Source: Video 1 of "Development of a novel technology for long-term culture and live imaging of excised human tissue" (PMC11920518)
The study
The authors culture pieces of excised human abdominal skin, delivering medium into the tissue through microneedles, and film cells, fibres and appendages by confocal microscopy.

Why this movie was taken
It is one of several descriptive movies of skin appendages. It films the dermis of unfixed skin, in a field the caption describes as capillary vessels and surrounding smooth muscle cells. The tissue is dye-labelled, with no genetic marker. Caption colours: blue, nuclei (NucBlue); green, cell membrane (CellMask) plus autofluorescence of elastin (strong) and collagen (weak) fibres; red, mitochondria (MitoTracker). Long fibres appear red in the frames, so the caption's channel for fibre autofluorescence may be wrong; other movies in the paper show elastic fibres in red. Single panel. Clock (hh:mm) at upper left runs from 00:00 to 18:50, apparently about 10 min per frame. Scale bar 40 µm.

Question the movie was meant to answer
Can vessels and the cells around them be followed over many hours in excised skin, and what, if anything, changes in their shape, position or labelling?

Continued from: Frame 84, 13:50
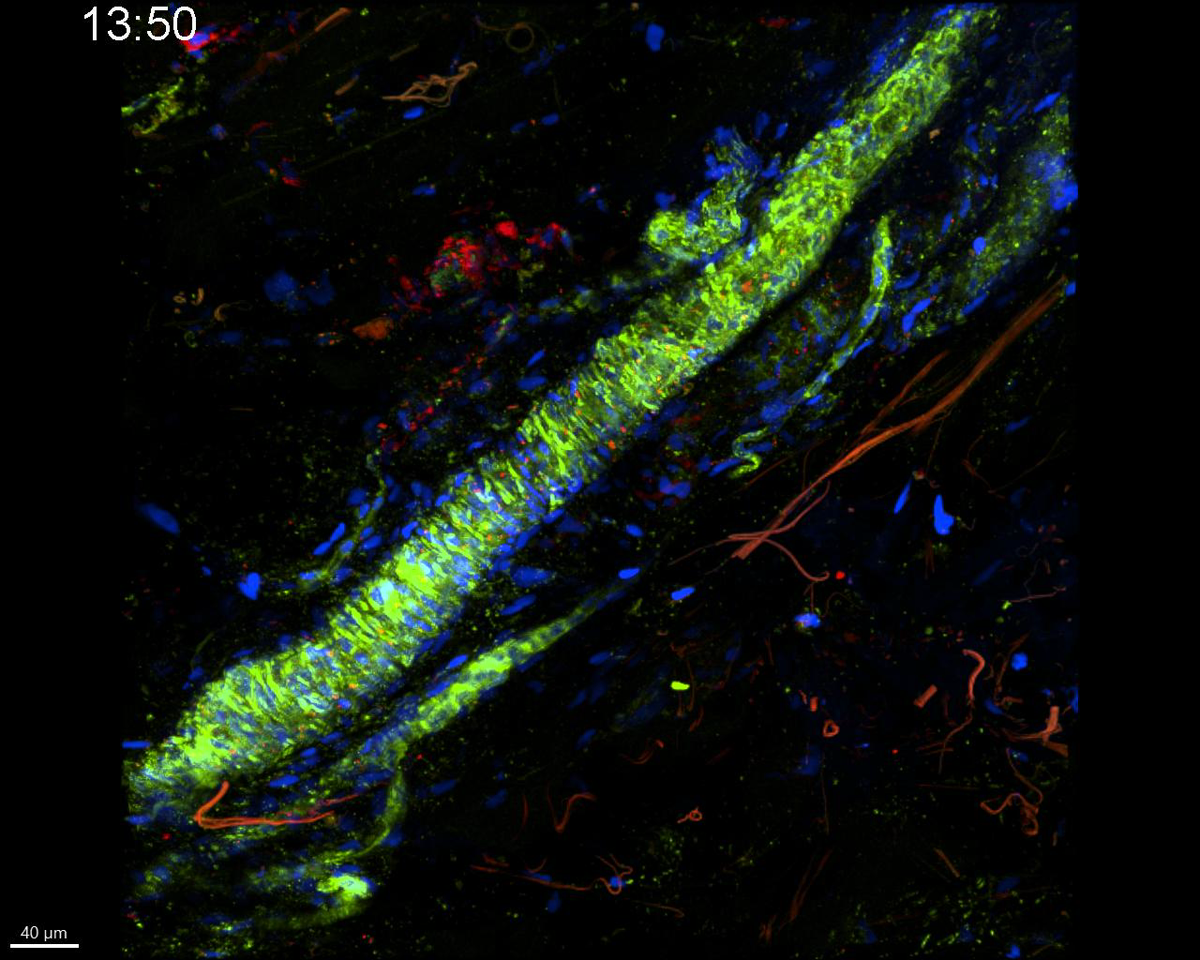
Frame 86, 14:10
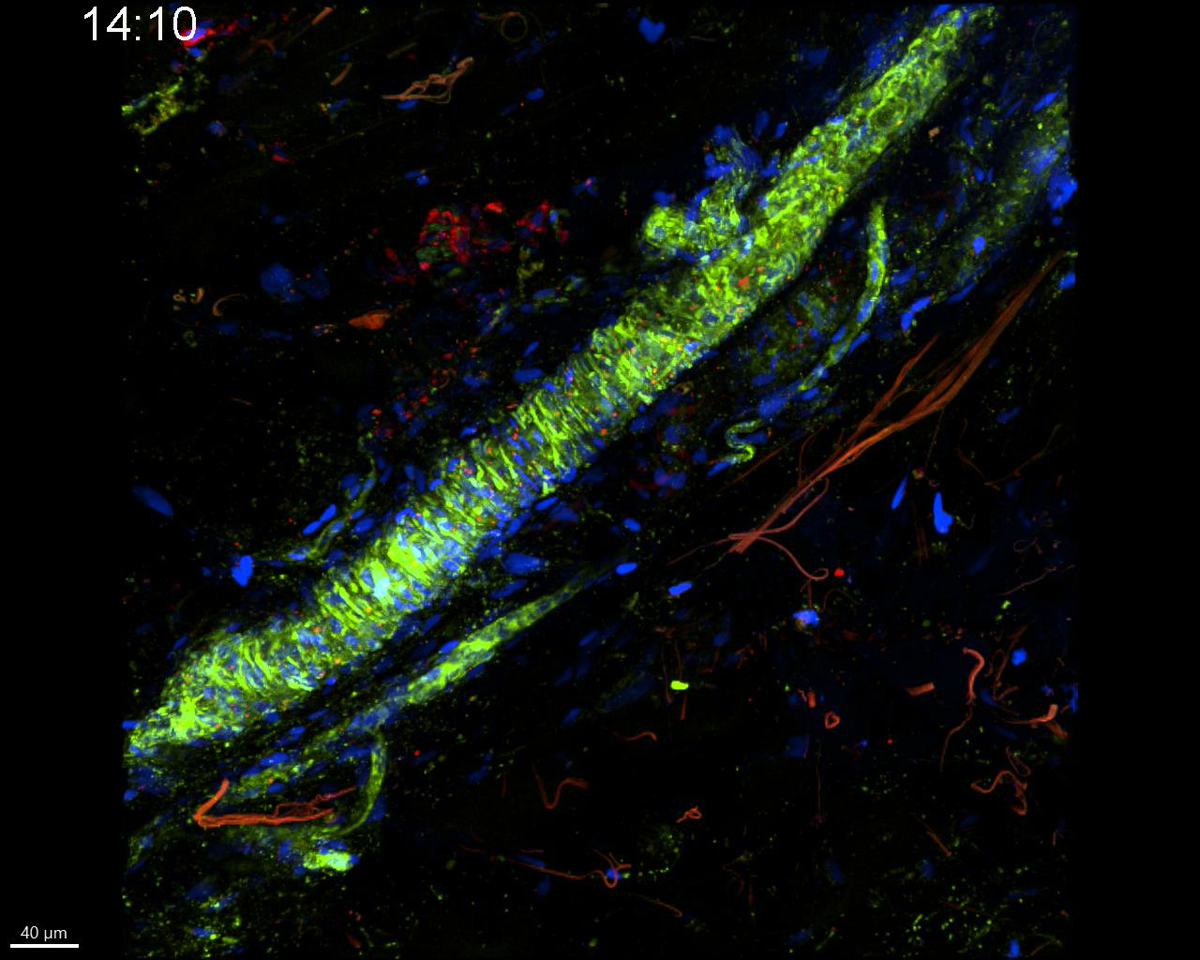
The dermis slips a second time, and more tissue joins in. Between the views labelled 13:50 and 14:10 the lower arteriole and its companion microvessel, which had not joined the previous slip, shift away from the hooked elastic fibre. The 14:00 view repeats the one before it, so the slip is timed only to within 20 minutes and a pause before it cannot be claimed. Nuclei flanking the arteriole move roughly 10 µm, the lower wall and microvessel about 15 µm, and the bright tissue beyond its lower end about 17 µm, while the hook and most distant matrix nuclei move only 1-3 µm. Two large displacements within about half an hour suggest loss of an attachment, release of stored tension or a change in medium pressure, rather than smooth viscoelastic creep.

The disturbance now reaches farther up: the thin tube beside the upper arteriole also shifts, and a nearby elastic bundle shows more separate strands. The forked elastic fibre's end curls from an open hook into an almost closed loop, as if tension around it had dropped. The lower arteriole and microvessel both look slightly slimmer, but their texture changes in the same step, so a new focal depth explains this better than constriction. The hoops remain continuous.

The MitoTracker-bright cluster also shifts, dims and breaks into separate clumps in this step, losing most of its bright area. Depth therefore strongly affects its appearance, which weakens my earlier suggestion of cell breakdown there.

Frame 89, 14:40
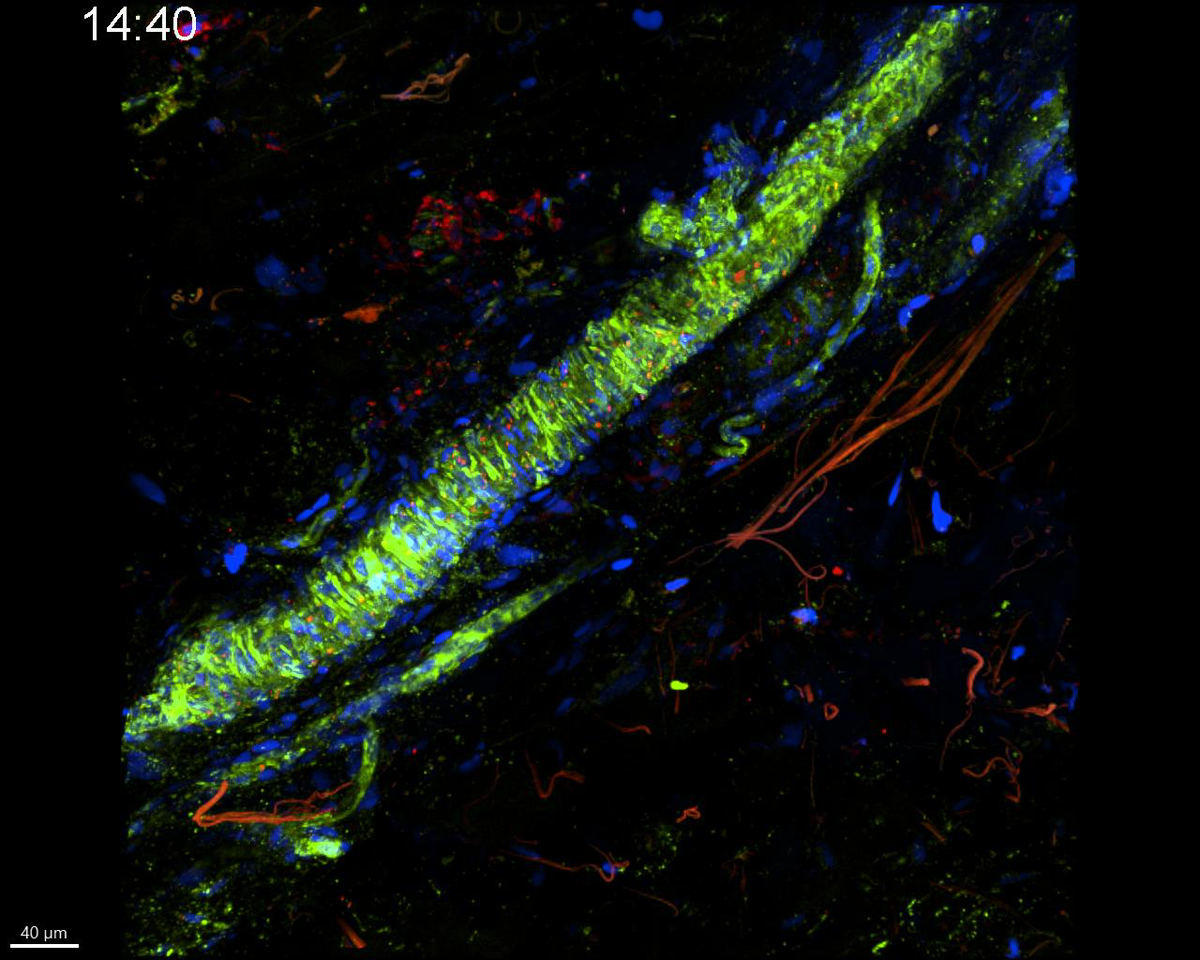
The dermis keeps slipping, and more of it is now involved. Nuclei flanking the arteriole shift about 2-3 µm by 14:20 and another 5-6 µm by 14:40, sideways and away from the hooked elastic fibre, which again stays almost fixed. The 14:30 view repeats 14:20, so the motion could have been continuous; it is slower than the preceding slip, which fits a sudden release tailing off.

Cells on the far side of the arteriole, including the MitoTracker-labelled cluster and nuclei higher up, now shift several micrometres too. In the matrix beyond the microvessel, neighbouring features part company: some nuclei and fibres move only 1-3 µm, while others a few cell widths away move up to about 10 µm in the arteriole's direction. Material at different depths is therefore probably shearing, or the whole piece is tilting so that one depth shifts more than another, and the "hooked" fibre may lie above or below the arteriole rather than touch it. The nearby elastic bundle splays further and the forked fibre's end closes into a loop, consistent with changing tension or viewing depth.

The lower wall translates with its hoops intact and its calibre near 50 µm, unlike constriction. MitoTracker clumps persist without clear recovery or loss.

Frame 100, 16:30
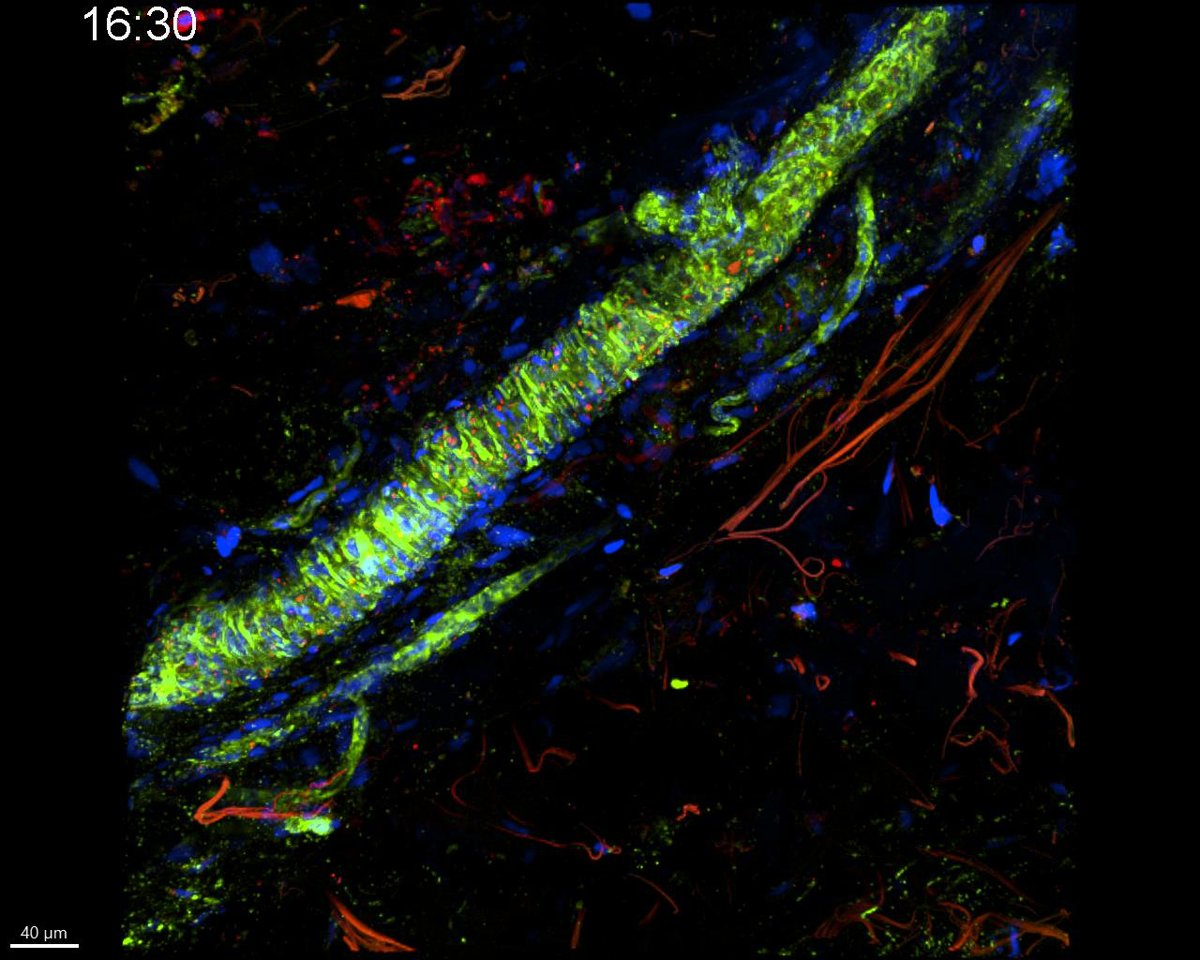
The dermis has gone from abrupt slips to fairly steady motion at about 7 µm per hour, roughly a third of the pace of the hour before, slowing toward the end. From 14:40 to 16:30 the arteriole, its companion microvessel and flanking nuclei drift about 12 µm, and the MitoTracker-labelled cluster about 10 µm the same way. In the distant matrix, some bright nuclei and fibres move only 2-5 µm, while dimmer ones beside them move up to 20 µm, more than the vessel itself. The moving material is therefore not just a layer around the arteriole; depths slide past one another, or the whole piece tilts. Viscous creep after the slips, or slow swelling from delivered medium, explains this better than pressure pulses.

The hooked fibre's bend hardly moves, but its shaft arches toward the vessel, so it is partly dragged by moving tissue. The microvessel's curved branch now continues visibly alongside it, and the forked fibre's looped end rounds into a ring. Elastic fibres appear in the matrix far below the vessels, so the tissue is probably also moving through the imaged depth.

The lower arteriole carries its hoops along without narrowing. Elastic fibres and small puncta in the wall brighten in the MitoTracker channel, the puncta rising by over 40% in number. Signal gained by fibres is not mitochondrial, so rising cellular signal here cannot be read as mitochondrial recovery.

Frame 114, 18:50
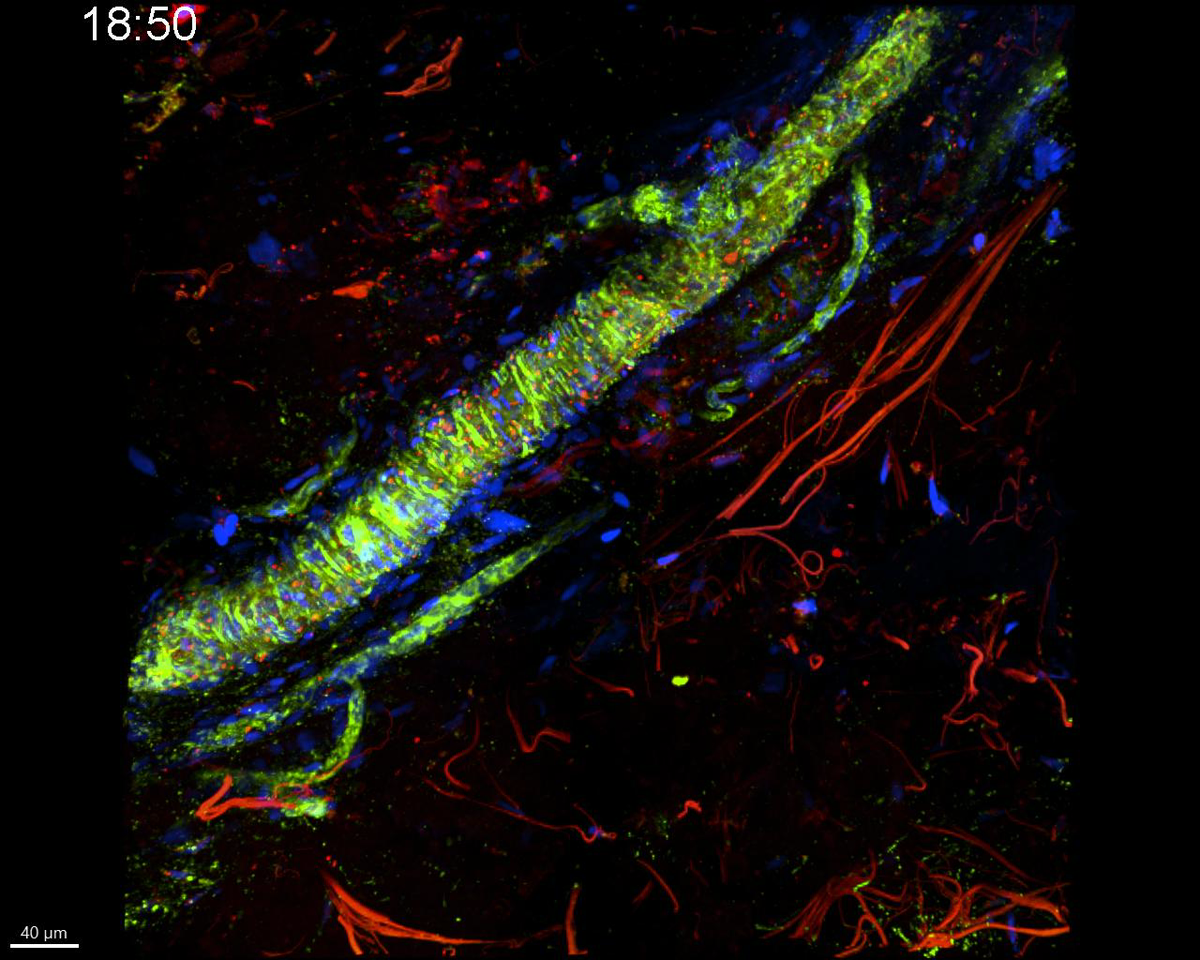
The displaced dermis keeps moving, but at less than half its earlier pace. The lower arteriole and flanking nuclei drift about 7-10 µm in 140 minutes. The hooked elastic fibre's bend and some bright distant nuclei hardly move, while other distant nuclei and fibres travel up to about 15 µm, so motion still differs with depth. The lower wall again travels without narrowing, its hoops intact and its width near 50 µm. The upper wall looks slightly slimmer than before the slips; a changed plane through the tube is likelier than constriction confined to that stretch, but the view cannot exclude it. Beside the looped structure, a thin tube now shows as its continuation, supporting the idea of a side branch.

The MitoTracker channel keeps brightening, and from about 17:20-17:40 the gain spreads from elastic fibres and wall puncta to the diffuse background. Elastin has no mitochondria, so the general rise is not recovery of membrane potential; altered detection or display, redistributed dye or rising autofluorescence is likelier. Another movie from this study, filmed over nearly 24 hours, also shows dermal fibres gaining this signal while the epidermis loses it. The wall puncta could be mitochondria or autofluorescent lysosomes, and this channel cannot separate them.

After nearly 19 hours, vessels and neighbouring cells remain traceable and the wall's architecture survives. Position and labelling changed most; neither contractility nor viability was shown.

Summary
This dermal field centres on a vessel about 50 µm wide, probably a small arteriole. Its transverse, hoop-like wall cells fit circular smooth muscle, which in the body sets calibre and flow. Excision removes blood flow and central nerve input. The wall stays continuous for 18:50 and its lower stretch keeps its width, while the surrounding dermis moves.

The lower vessel and its neighbours creep at a falling rate and are almost still by about 11:30. Abrupt displacement follows between 13:40 and 14:40, then drift that slows to the end. Nuclei flanking the lower arteriole travel about 45 µm after 11:30, yet the bend of the hooked elastic fibre hardly moves. In the distant matrix, some nuclei stay nearly still while others beside them move as far as the vessel or farther, so depths shear or the piece tilts. Released tension, swelling or medium pressure could drive this. About a quarter of the images repeat the one before, so step times are uncertain by 10-20 minutes and pauses between steps are unproven.

MitoTracker signal is nearly gone from the mid-wall patch by 04:00 and falls later in flanking cells, while a cluster on the other side becomes labelled between about 01:20 and 06:30. Many elastic fibres fade in the same channel over the first half, so bleaching or washout contributes. The channel later reverses: some fibres brighten from about 12:00, wall puncta clearly by 14:40, and diffuse background from about 17:30. CellMask fades throughout; in the initially saturated upper wall this uncovers a mesh of cell outlines.

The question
Partly answered. Vessels and many neighbouring cells can be followed: the arteriole, companion microvessel and several flanking nuclei are recognisable at 00:00, 06:30, 11:30, 14:40 and 18:50. Calibre of the lower wall and its hoops persist. Position changes most, especially between 13:40 and 18:50, and labelling changes throughout.

Following every cell is less secure, because tissue moves through the imaged depth, shown by elastic fibres newly visible below the vessels at 18:50. Depth changes also limit readings of cell shape and dye, and may explain why the upper wall looks slightly slimmer after 13:50. The movie shows preserved architecture, but it does not test contractility, blood flow or viability, and has no undelivered-medium control to show that microneedles preserved the tissue.

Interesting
1. Vessel-bearing tissue, and part of the distant matrix, moves past other nuclei and elastic fibres, first abruptly, then with slowing drift. Dermal layers may be weakly coupled or losing attachments, or the piece may be tilting. I am confident of relative movement, but not its cause. Logging medium pressure, tracking cells in full depth stacks and comparing collagenase inhibition would help.

2. The MitoTracker channel fades and then recovers in elastic fibres as well as cells, and puncta dot the arteriole wall before the background rises. Muscle cells may be accumulating lysosomes, fragmenting mitochondria or internalised dye, though the depth change after 13:40 could have exposed them. Another movie from the study also shows fibres gaining this signal over nearly a day, so it may be a general effect of long culture or imaging. Confidence in the rise is high, in its cause low. A lysosomal dye, spectral imaging and unlabelled tissue could separate these.

3. The free end of one forked elastic fibre bends from pointing down, to flat by 04:00, to an upturned hook by 11:30, then closes into a loop during the slips at 14:10-14:40 and a ring by 16:30. Elastic recoil as tension falls would do this; rotation in depth could mimic it. Confidence in the shape change is high, in recoil moderate to low. Depth stacks, and skin held at fixed stretch, would test it.

